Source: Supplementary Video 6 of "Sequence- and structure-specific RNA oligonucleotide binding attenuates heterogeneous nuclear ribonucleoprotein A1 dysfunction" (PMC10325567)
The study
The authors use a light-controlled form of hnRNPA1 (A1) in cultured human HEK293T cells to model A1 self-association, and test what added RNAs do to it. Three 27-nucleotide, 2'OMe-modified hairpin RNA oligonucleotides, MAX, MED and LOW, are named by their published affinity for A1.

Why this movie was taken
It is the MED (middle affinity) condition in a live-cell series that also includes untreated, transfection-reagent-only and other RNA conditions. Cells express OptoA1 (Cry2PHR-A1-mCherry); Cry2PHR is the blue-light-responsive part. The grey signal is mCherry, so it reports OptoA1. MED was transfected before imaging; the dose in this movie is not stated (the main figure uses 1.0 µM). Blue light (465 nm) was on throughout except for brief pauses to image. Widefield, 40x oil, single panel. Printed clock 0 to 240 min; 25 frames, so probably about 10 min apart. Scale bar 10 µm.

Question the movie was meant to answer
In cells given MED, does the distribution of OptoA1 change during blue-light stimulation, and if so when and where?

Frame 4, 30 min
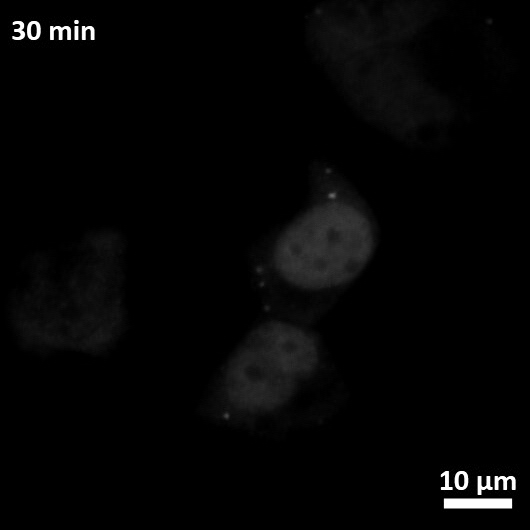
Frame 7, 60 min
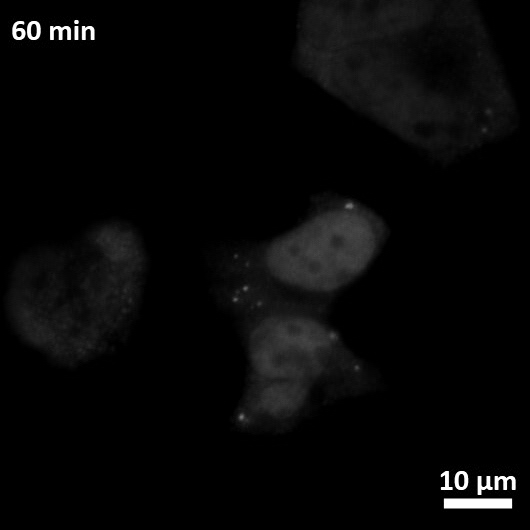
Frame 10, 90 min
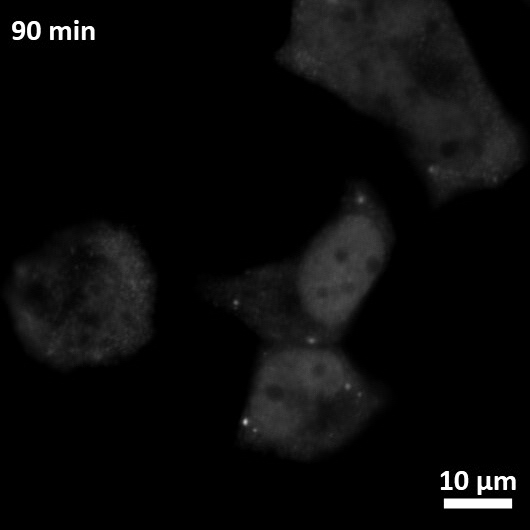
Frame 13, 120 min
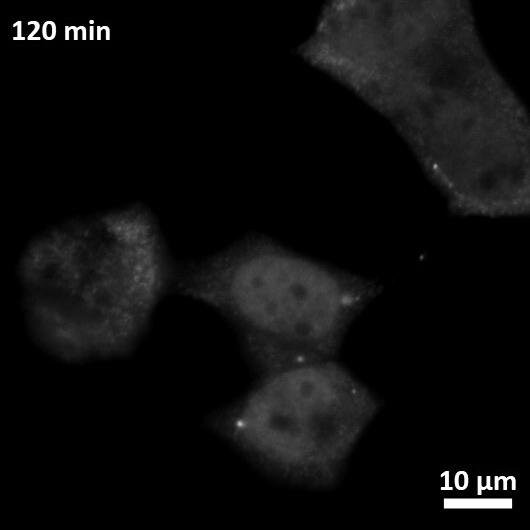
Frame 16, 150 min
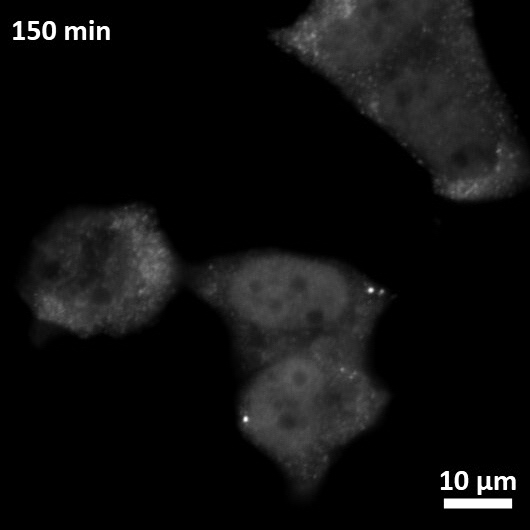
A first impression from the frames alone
Cells that become visible during blue light never show nucleus-dominated OptoA1. Seen: the bright pair starts with strongly nuclear OptoA1. The two neighbours, almost invisible at 0 min, show a nucleus and cytoplasm of similar brightness as they appear. In the left neighbour the granular cytoplasm becomes brighter than its dark centre. Known: A1 is imported by transportin, and Cry2 oligomerizes in blue light. Inference: protein made before illumination was imported normally, whereas protein made under light may oligomerize before import and stay in the cytoplasm. Localization would then depend on whether a cell expressed OptoA1 before or after light onset. A saturated import pathway, cell-cycle stage, or a nucleus out of focus are alternatives. The notes describe the pair's loss of nuclear dominance but not this difference in cell history.

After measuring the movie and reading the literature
Late-appearing cells differ: one starts nucleus-bright
Of the two neighbours that become visible after the blue light starts, one first shows the protein mainly in its nuclei and the other is low in the nucleus throughout, so the movie does not show that cells lighting up late never have nucleus-dominated protein.

hnRNPA1 normally sits in the nucleus. The first reader reported that two neighbours of the bright pair, nearly black before blue light, never become nucleus-dominated, and proposed that protein made under light oligomerizes before import. The cause cannot be tested here: there is no dark control, light-insensitive Cry2, pulse label or nuclear stain.

The observation holds for 1 of 2 neighbours. With gain, the upper one appears first as two large nucleolated nuclei while its cytoplasm is black or dim. The measured nucleus/cytoplasm ratio was about 6.7 at 30 min, 2.4 at 40-50 min, 1.7 at 60 min and 1.1 at 120 min. Clipping inflates the early values, but a 10-grey pedestal still leaves 1.9 at 30 min. At normal brightness the dim cytoplasm disappears, so the nuclei can be mistaken for an evenly filled cell (inference). The left neighbour is as described, below 1 at all seven times.

Other movies are mixed. Across this movie and Videos 1, 5 and 7, 2 of 6 measured late or barely visible cells start nucleus-dominated, 2 start near 1.1-1.2 and 2 are below 1. In Video 5 one such cell gains about 94% of its nuclear brightness by 120 min under light with a ratio still 3.2, against a rule that fluorescence appearing under light stays outside. Yet the comparison leans partly the reader's way: 10 of 12 cells visible before light were clearly nuclear, against these 2 of 6 (hand-calculated Fisher about 0.11; unblinded). The 2 low pre-light cells are in Video 1, which also supplies 2 of the 4 low late cells, so a movie or cell-state effect could produce this.

The ratio fell over time in 5 of 7 cells followed, including the old bright pair's upper cell (8.9 to 0.74); the left neighbour stayed low and the Video 7 cell rose. Thus an outward shift is not confined to late cells.

My preferred reading, an inference at about 65%, is cell-to-cell variation in starting balance plus an outward shift in many cells as OptoA1 accumulates. Import saturation, light-driven retention and widefield thickness could each contribute. Oligomerization before import in a subset remains possible.

Figure 4B shows these very cells, but the text read measures cytoplasmic clusters. The nearest opened paper established predominantly nuclear OptoA1 without light; light-tagged TDP-43 in zebrafish neurons spreads outward after about 90 min. Nothing is established as new: the stated rule is contradicted by one of its own two examples.

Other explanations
1. Reader's model: protein made under light oligomerizes before import and stays out. As a rule for late cells about 10%; as a contributor in some cells about 15%. For: 4 of 6 late cells not nucleus-dominated. Against: 2 of 6 are; the Video 5 nucleus gains most of its fluorescence under light; the old pair shifts too; 2 of 12 pre-light cells are low. Mechanism untested.
2. Import saturation or rising dose, about 35% as contributor to the outward shift. For: ratio falls as cells brighten in 5 of 7. Against as sole cause: left neighbour is low while very dim.
3. Light-driven export, retention or stress, about 35% as contributor. For: old cells shift too; CRY2olig-TDP-43 precedent. Against: nuclear signal rises, not falls. No dark control.
4. Focus, thickness or rounding in widefield, about 40% for the left cell. For: rounded cell. Against: also low at 20-40 min when less round. No z-stack.
5. Display clipping: makes dim cells look MORE nuclear, so it cannot create the low left cell, but inflates the early upper-neighbour ratio.
6. Nuclear-envelope or cell-cycle state: not testable. Rivals 2-5 can act together, so percentages do not sum to 100.

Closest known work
Nearest, opened: PMC7998649 (Clarke 2021, passages read). Same OptoA1 construct and cells: predominantly nuclear without light at 12 h, with a quantified ratio; clusters only cytoplasmic; TNPO1 return of monomer suggested. Differs: no late-expressing cells in the passages read.
PMC7035286 (Asakawa 2020, passages read): light on CRY2olig-TDP-43 in zebrafish neurons; nuclear enrichment lasts about 90 min then spreads. Same: slow outward shift under light. Differs: protein, tag, animal; no old/new protein comparison in the passages read.
PMC9311884 and PMC10804745: abstracts only.
Left as new: nothing established; only an untested, non-significant tendency for late cells to be less nuclear. No direct test found in 6 searches.

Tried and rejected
Global display change: rejected, the upper neighbour's nucleus rises about tenfold by 120 min while the pair's upper nucleus rises about 1.4-fold. Clipping as cause of low N/C: rejected by direction and pedestal test. First rim boxes at 70-90 min gave unstable ratios (1.06, 3.5, 1.65), replaced and overlaid; still variable. Not counted: dark-centred outline at Video 5 lower right, possibly cell-free; Video 7 top-edge cell, cut off by the frame, with readings 1.07, unusable, 0.85, which would also be non-nuclear if counted. A blind segmentation of all cells was not done.

